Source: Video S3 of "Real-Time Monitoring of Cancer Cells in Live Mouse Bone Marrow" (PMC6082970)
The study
The authors set up two-photon imaging windows in anaesthetised live mice, one over the skull (calvarial) marrow and one over a donor femur opened and transplanted under a dorsal skin chamber, to watch cancer cells in bone marrow.

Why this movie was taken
It is part of the basic description of cancer cells in marrow. MCF7-RFP cells (human breast cancer line, red) were injected into the tail vein of mice whose monocytes and macrophages express GFP (green; CX3CR1-GFP in the text, "CXCR1-GFP" in the caption). It accompanies the transplanted-femur figure, so that window is likely, but the caption does not say. Left panel: green cells, apparently with red overlaid; right panel: red channel of the same field. The grey signal is not identified in the caption; second harmonic signal was also collected in the study. Printed clock 00:00:00 to 00:49:30, 100 frames, so about 30 s apart. Scale bar 50 µm.

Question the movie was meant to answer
Where are the green and red cells in the marrow, and how does each behave over time?

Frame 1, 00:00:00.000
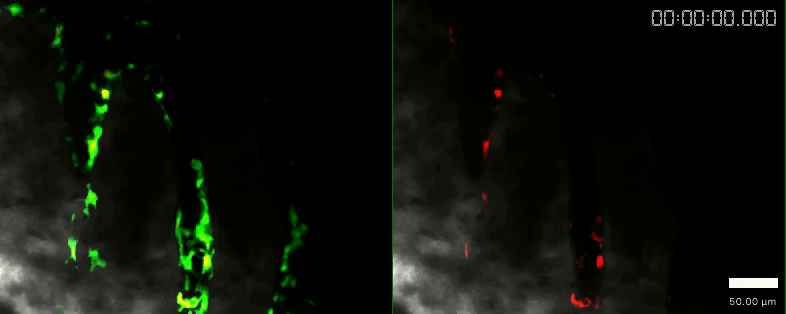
Bone marrow is a soft, blood-forming tissue threaded by thin-walled sinusoids and enclosed by bone. In CX3CR1-GFP mice, GFP marks monocytes, which can patrol or enter vessels, and macrophages, which mostly stay put, extend processes and engulf dying cells and debris. Human MCF7-RFP cells injected into a tail vein must survive the circulation, lodge in marrow vessels and perhaps cross the wall. The movie asks where these two populations sit and whether they move, touch or ignore each other over about 50 minutes.

At the start, the GFP cells are not scattered evenly. They form chains along narrow tracks, and in one place two chains flank a dark strip roughly 30-40 µm across. These tracks are probably vessels or marrow channels, with the unidentified grey signal perhaps partly bone matrix or collagen, but no vessel label confirms this. Many GFP cells are elongated or branched, which suits macrophages attached to a surface better than round, free-flowing monocytes.

The RFP signal is sparse, and most of it coincides with GFP. Many pieces are about 10 µm or less, small for whole MCF7 cells. They could be tumour cells pressed against macrophages, engulfed fragments, or autofluorescence or spectral bleed-through; one frame cannot decide.

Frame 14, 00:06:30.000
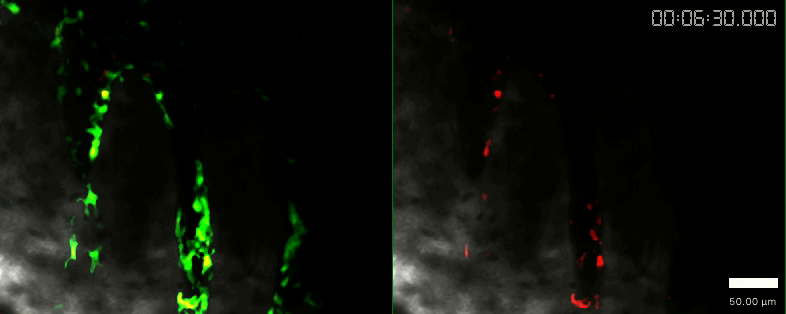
The GFP population is now behaving in two ways: most cells hold their positions and probe, while at least one appears to crawl. A rounded GFP body swells from one of the two chains flanking the dark strip at about 2-3 minutes, sits within the strip by 4:30, then joins the opposite chain by 6:30. Covering roughly 15-20 µm in about four minutes suits actin-driven migration and is far too slow for free flow, so if the strip is a vessel, this cell is probably crawling inside it.

The branched cells nearby stay anchored. One elongated cell extends a thin side process from about 3 to 5:30 and has largely withdrawn it by 6:30, as a macrophage sampling its surroundings would.

The brightest RFP bodies barely move. A small, faint RFP spot seems to travel with the crossing cell, which favours engulfed material, autofluorescence or bleed-through over an independently migrating tumour cell.

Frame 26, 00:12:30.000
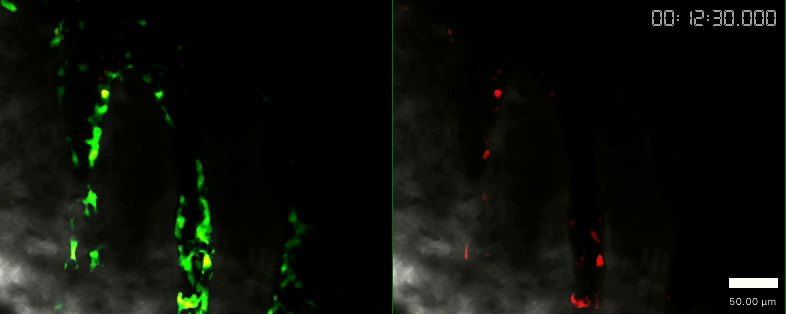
GFP cells keep moving along the tracks, and one probably crosses the dark strip back the way the first crosser came. The chain that received that cell sends a curved extension into the gap after about 8 minutes. It stretches into a thin arch of roughly 20 µm to the first chain at 9:30, and by 10:00 the arch has let go of the chain it came from. A GFP body then slides down the first chain until 12:30, at roughly 8 µm/min. An arch that empties forward into a travelling body suits a crawling cell drawing in its rear better than a protrusion pulled back. It may be the first crosser returning, but its identity was not secure while it lay within the crowded chain.

In the other track, a small, faint GFP body appears beside a branched cell at 8:30, seems to form an arch against it at 9:30, then moves on past it. It covers about 40 µm in four minutes, near the 9-19 µm/min reported for patrolling monocytes in small venules (PMC5742122). The branched cell stays put, like a resident macrophage.

The brightest RFP bodies remain GFP-associated and stationary, so independent tumour-cell migration is still not evident.

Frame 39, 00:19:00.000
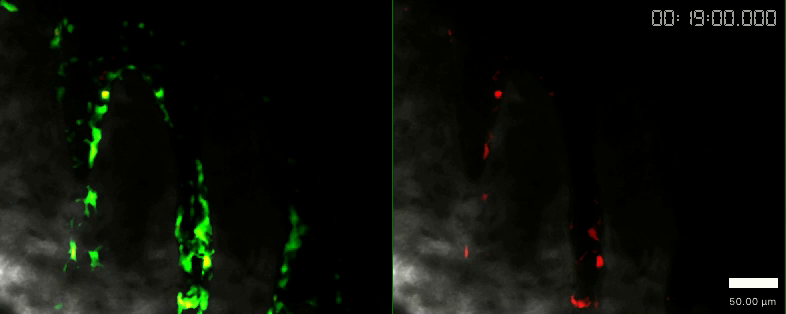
A GFP cell crosses the dark strip again, probably the body that came back over the arch and slid down the first chain. It forms a rounded bulge on that chain by 13:00-13:30, moves along it until 16:30, spans the gap at 17:00-17:30 and merges with the opposite chain by 18:00-19:00. The path is roughly 25 µm in five minutes, slow enough for crawling on a surface or on neighbouring cells. One cell going back and forth would explain these crossings as well as several cells would; a monocyte is likely, though a motile macrophage is possible.

A weak RFP spot makes the same journey and reaches the RFP already on the far side. It stands out only once the body passes a stationary RFP spot on the first chain, which stays behind, so the cell may have carried the material or picked it up there. Cargo, autofluorescence or bleed-through fit better than a tumour cell riding on it.

In the other track, the small GFP body continues along the far border, meets the tip of the elongated cell's side process at 13:30-14:00, and slides down that cell's flank by 15:00-16:00. From 8:30 its path is nearly 90 µm at about 12 µm/min, so this is brief contact during patrol-like crawling. The elongated cell and the brightest RFP bodies remain fixed.

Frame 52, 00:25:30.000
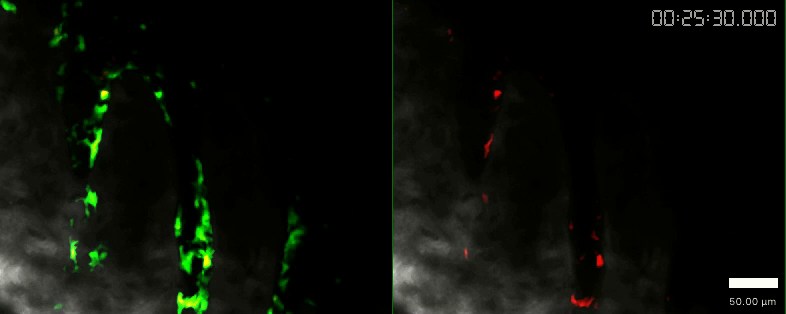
Small GFP cells probably crawl along both parts of the branched-cell track, now in the opposite direction to the earlier traveller, which suggests a shared two-way route. One appears beside a branched cell's side process at 21:00, stands clear of it by 21:30-22:00, and is smaller and farther along at 23:30. That is about 20 µm in 2.5 minutes, within the range of crawling monocytes; a detached process tip or a cell changing depth would look similar. A fainter body presses against the upper elongated cell at 21:00, slides down its flank, separates at 22:30 and nears the tip of the grey-poor channel by 23:30. Farther along, another branched cell gains a rounded lobe at one tip at 24:00, which shifts along its flank by 25:30 as an arriving neighbour might, although I do not see where it came from.

The upper elongated cell ends with a straight side arm at 25:30. Its RFP streak lengthens but stays within it, consistent with contents deformed by the host cell.

In the dark strip, I see no further complete crossing. The first chain separates into distinct bodies, while the second thins where the last crosser joined it. The RFP patch there shrinks too, so its contents have probably spread or left the focal plane. The brightest RFP bodies remain fixed.

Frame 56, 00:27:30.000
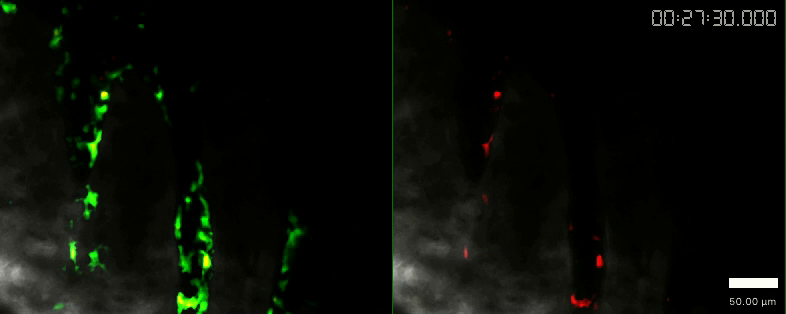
GFP bodies continue to travel along the cell tracks, while the dark strip seems to loosen. At 26:00 a bridge links the chain carrying the brightest RFP body there to the opposite chain; it thins and has gone by 27:30, with a faint RFP spot beside it. A small rounded body climbs past the top of the RFP-bearing chain from 25:30 to 27:00, and others lie free within the strip at 27:00 and 27:30. They could be monocytes detaching or pieces of process, and I cannot trace one across. The grey signal and the GFP also dim together at 27:30, so a change in depth may account for part of this loosening.

In the other track, the lower branched cell's rounded lobe shifts from its flank to its foot by 26:00 and flattens by 26:30. A lobe that moves round the cell in this way suits a small neighbour crawling over it, although a changing protrusion is possible. The next branched cell up gains a rounded swelling at its foot at 27:00, which hangs farther out at 27:30, either a bulb-tipped process or another small cell. In the upper elongated cell, the RFP streak shortens and gathers at the side-arm branch, as movable contents inside the cell would.

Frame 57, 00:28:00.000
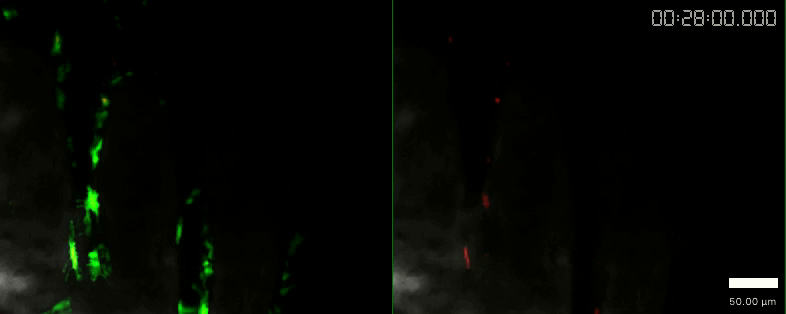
The GFP cells probably did not rearrange in these 30 seconds. The tissue moved while it was scanned: structures are displaced by about 6 µm, cells in separate tracks dim or brighten together, and the grey signal falls by more than half, so the plane also changed in depth. The loss of the free bodies in the dark strip, and of its brightest RFP body, is therefore not evidence of migration or death.

The new plane still shows GFP chains on both sides of the strip, so the cells probably line its borders through some depth. The lower branched and elongated cells look longer and seem to have extra processes, but they are stretched in one direction and one side process appears twice, so these shapes come from motion and say nothing about macrophage form.

RFP fades from the upper elongated cell although its GFP stays strong, yet remains in the two cells below it, while a bright GFP neighbour has none. Simple GFP bleed-through would not give this pattern; localised contents, including autofluorescent material, fit better.

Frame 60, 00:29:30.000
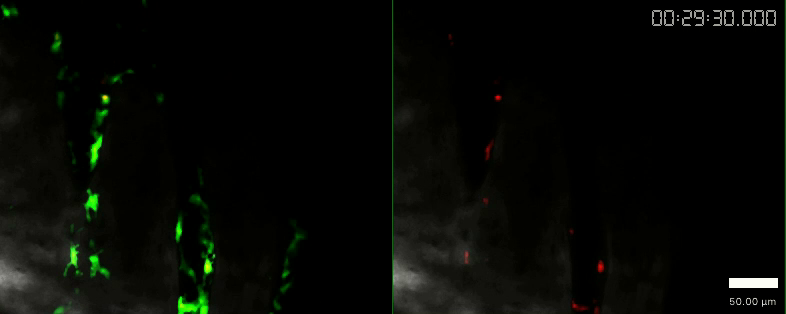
The tissue is drifting back toward its earlier position, and the main GFP and RFP bodies reappear in place, so the losses at 28:00 were not cell departure or death. The return is only partial: by 29:30 structures are still about 4 µm off, and the grey and GFP signals remain well below their earlier levels. In the dark strip, the brightest RFP body returns faintly at 28:30 and strongly by 29:30, within the same GFP chain. The RFP streak in the upper elongated cell also returns by 29:00-29:30, while RFP in the two cells below it shrinks.

This opposite change shows that the RFP material lies at different depths in different cells. In the upper cell it fills only part of the depth spanned by GFP, as expected of an internal compartment such as a phagosome, or of a fragment pressed against the cell; autofluorescent granules remain possible.

Between the branched cells, a small GFP body stands free at 28:30 and moves about 10 µm toward the lower one by 29:30. It is probably the swelling that hung from the upper cell's foot at 27:30, which favours a crawling cell over a sampling process. I see no new crossing of the strip and no independently migrating tumour cell.

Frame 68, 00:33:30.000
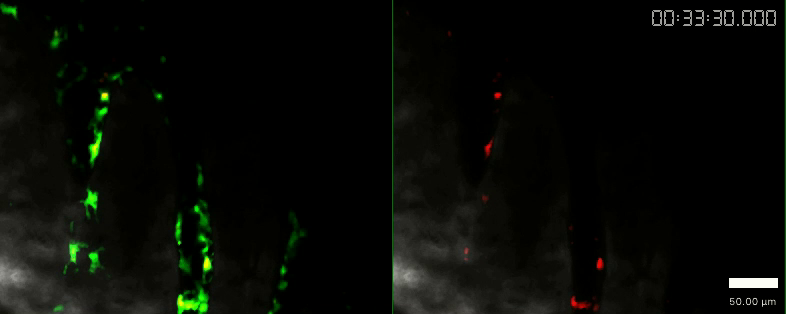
A small GFP body joins the lower branched cell and probably crawls over it, while the anchored GFP cells move their processes rather than their bodies, as resident macrophages typically do. The body that had been approaching reaches the branched cell's upper tip at 30:00, thickens it at 30:30, and lies along its flank at 31:00-31:30. A tapering extension of roughly 20 µm follows at the cell's foot by 32:00 and shortens by 33:30. This ordered passage from tip to foot suits a travelling monocyte or motile macrophage, although the two cells share one label and cannot be fully separated. Its elongated partner swells at one foot from 31:00 to 32:00, then extends a side arm from its opposite end by 33:30.

The upper elongated cell carries a short side arm from 31:00 to 33:00 that is largely withdrawn at 33:30. Its RFP streak nearly doubles in peak brightness as it gathers into a compact body, more than the stationary RFP bodies regain, consistent with internal contents moving as the cell changes shape.

In the dark strip, GFP thickens low on the chain opposite the brightest RFP body, but I cannot trace a complete crossing. RFP brightens at the strip's lower end as the tissue keeps settling, so it need not mean uptake or tumour-cell arrival. The RFP patch seen on the far chain before 28:00 has not returned. The brightest RFP bodies stay fixed.

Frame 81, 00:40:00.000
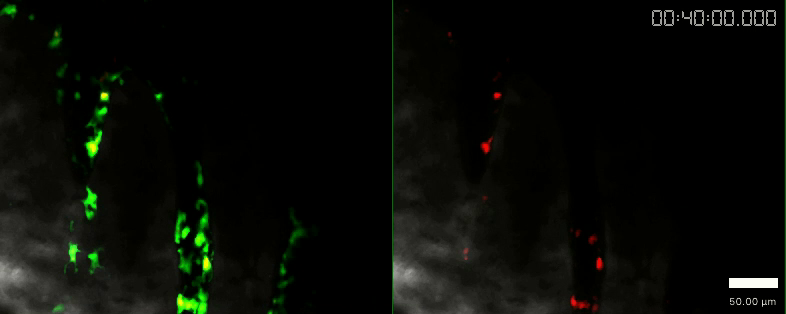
GFP cells are crowding into the dark strip, and some now show RFP signal. From 34:00 to 35:30 a broad lobe from the chain opposite the brightest RFP body reaches into the gap, then narrows by 37:00. A bridge spans the strip at 39:00-39:30 and has broken up by 40:00, while rounded bodies lie higher against both chains. They are probably crawling monocytes or motile macrophages, but I cannot trace one through a complete crossing.

Faint RFP specks there strengthen at 39:00-40:00 into distinct spots on these bodies, one beside each chain. New RFP synthesis would be too slow. The tissue shifts slightly at 39:00, when the grey signal and GFP brighten together, so a depth change may have revealed these cells; movement into view is the other likely cause.

In the other track, small GFP bodies travel again. One passes up the lower branched cell's flank at 34:30-35:30, is faint in the space beyond at 36:00, and reaches the upper branched cell's foot by 37:00, about 50 µm in three minutes if it is one cell. Another moves along the border facing the upper elongated cell from 34:00 to 36:30, about 30 µm. A rounded swelling sits at the branched cell's foot from 39:00. The upper elongated cell's RFP streak rounds up and enlarges, probably as its contents regroup.

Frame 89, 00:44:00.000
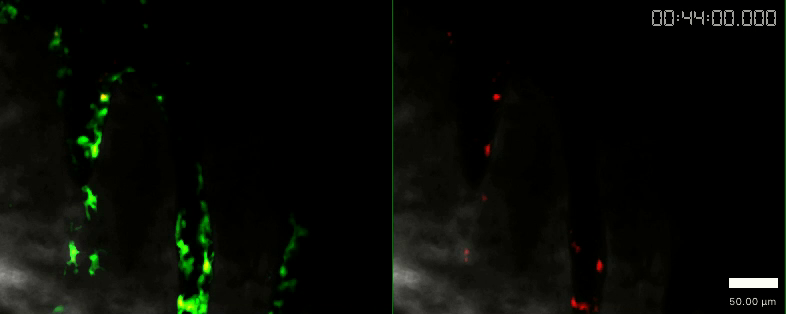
A GFP cell carrying RFP signal probably crawls along one border of the dark strip, clearer evidence for moving cargo than the earlier brightening. The RFP spot and its GFP body descend from 40:00, meet the brightest RFP body at 41:30, when that body looks larger and rounder, and a small RFP tail emerges beyond it at 42:00. If it is one cell, it covers about 35 µm in two minutes, fast but plausible for a crawling monocyte. The brightest body stays behind, so this looks like passing rather than merging or uptake. The RFP may still be a fragment or autofluorescence, not a live tumour cell.

Across the strip, a second RFP-bearing GFP body creeps down the opposite border, about 14 µm from 40:00 to 43:30, and settles against that chain. A bridge spans the gap at 42:30, a lower arch replaces it by 43:30, and the gap has reopened at 44:00, again short-lived contact, although the whole field dims at 43:30-44:00.

The upper elongated cell sends out a side arm from 41:30, and a rounded body stands at its side by 43:00 and enlarges by 44:00, either the arm's bulb or a neighbour in contact. The cell's RFP stays in the main body, so the cargo does not follow; it shrinks from 42:00, and only its last dimming coincides with that of the field.

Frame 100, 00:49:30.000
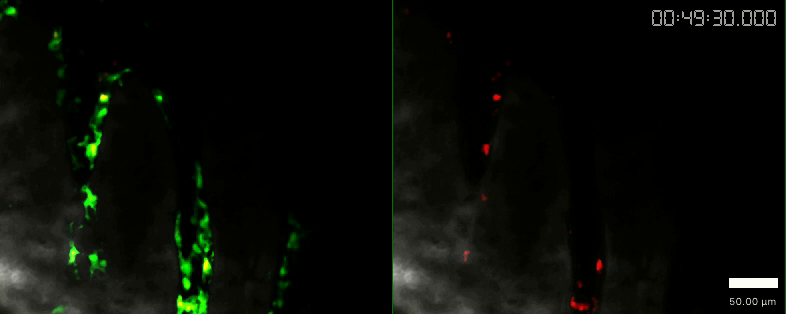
GFP cells are still moving between contacts in the dark strip. The RFP-bearing body that had settled on the chain opposite the brightest RFP body bulges into the gap at 45:00, a small rounded body sits in the gap at 47:30, and GFP gathers against the far chain by 48:30-49:30. This is probably another crossing, but the RFP fades by 46:00 and the field dims at 45:30, so I cannot follow one cell throughout.

Beside the upper elongated cell, one small body crawls away from the upper chain, about 18 µm from 46:30 to 48:30, while a second holds its place and is joined to the cell by a thin stalk at 46:00 and 48:00, so it is probably the bulb of the side arm. RFP stays in the main body. A small body approaches the foot of the lower branched cell and closes about 15 µm from 47:00 to 49:30, probably an arriving cell; a bulbous process drawing in is less likely because it starts detached.

Faint RFP specks with little GFP persist above the upper chain, where they have been since early in the movie, so bleed-through cannot explain them. They could be tumour-cell fragments or autofluorescent debris. The brightest RFP bodies end where they began: the GFP cells move, while no RFP cell clearly migrates independently.

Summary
Marrow macrophages and monocytes line narrow channels, probably vessels or marrow spaces, where they sample their surroundings and can engulf debris. Here most GFP cells stayed in chains along these tracks for 49.5 minutes. Branched and elongated cells kept their bodies in place while processes extended and withdrew (3:00-6:30, 41:30-43:30), as resident macrophages do. A mobile minority, probably monocytes or motile macrophages, crossed the dark strip at 2:00-6:30, went back over an arch at 9:00-10:30, and crossed again at 13:00-19:00, possibly one cell throughout. Small bodies repeatedly crawled along the other track in both directions, often pausing against anchored cells: at 8:30-16:00 (nearly 90 µm at about 12 µm/min), 21:00-23:30, 27:00-31:30, 34:00-37:00 and 46:30-48:30. These speeds match the 9-19 µm/min of patrolling monocytes in small venules (PMC5742122). The RFP signal was mostly small and associated with GFP cells; its brightest bodies kept their places, while weaker spots moved with GFP bodies. At 28:00 the tissue shifted by about 6 µm and changed depth. It had returned only partly by 29:30 and never fully, so brightness before and after cannot be compared directly.

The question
The movie answers partly. For GFP cells, the answer is fairly clear: they line the tracks at 0:00 and still do at 49:30, mostly anchored with active processes, while a few crawl (8:30-16:00, 13:00-19:00, 40:00-42:00). For cancer cells, it is unclear. The brightest RFP bodies occupy the same sites at 0:00, 19:00, 33:30 and 49:30, mostly within or against GFP cells, and none clearly migrates independently. Most RFP pieces are smaller than the roughly 20 µm MCF7 cells in the study's culture movie (Video S10), so live tumour cells cannot be separated from fragments, engulfed material or autofluorescence. Without a vessel label, no cell can be placed securely inside or outside a vessel.

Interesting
1. Macrophages may hold tumour debris. RFP in the upper elongated cell changes shape, yet stays out of its side arm (41:30-43:30); bright GFP cells without RFP, and RFP specks with little GFP from the start, argue against simple bleed-through. Internal cargo is moderately likely; tumour origin is uncertain. Test with tumour-free controls, spectral imaging, human-specific staining and a phagosome label.

2. Motile GFP cells may carry RFP material. Spots travel with them at 13:00-19:00 and 40:00-42:00, the second passing the brightest RFP body without apparent uptake. Co-movement is likely; transport of tumour antigen is speculation. Test with photoconvertible tumour cells, faster volumetric imaging and monocyte depletion.

3. GFP cells may mark a continuous border. At 0:00 the two tracks almost join in an arch around a finger-like region. The strip, and a second channel beside the upper elongated cell, are each roughly 25-30 µm wide, almost free of grey signal and edged by GFP cells; the crawling bodies reuse them. These could be bone-surface macrophages, or cells around vessels in bone channels. The arrangement is clear; its identity is not. Test with dextran, endothelial staining, separate second-harmonic imaging and three-dimensional stacks.

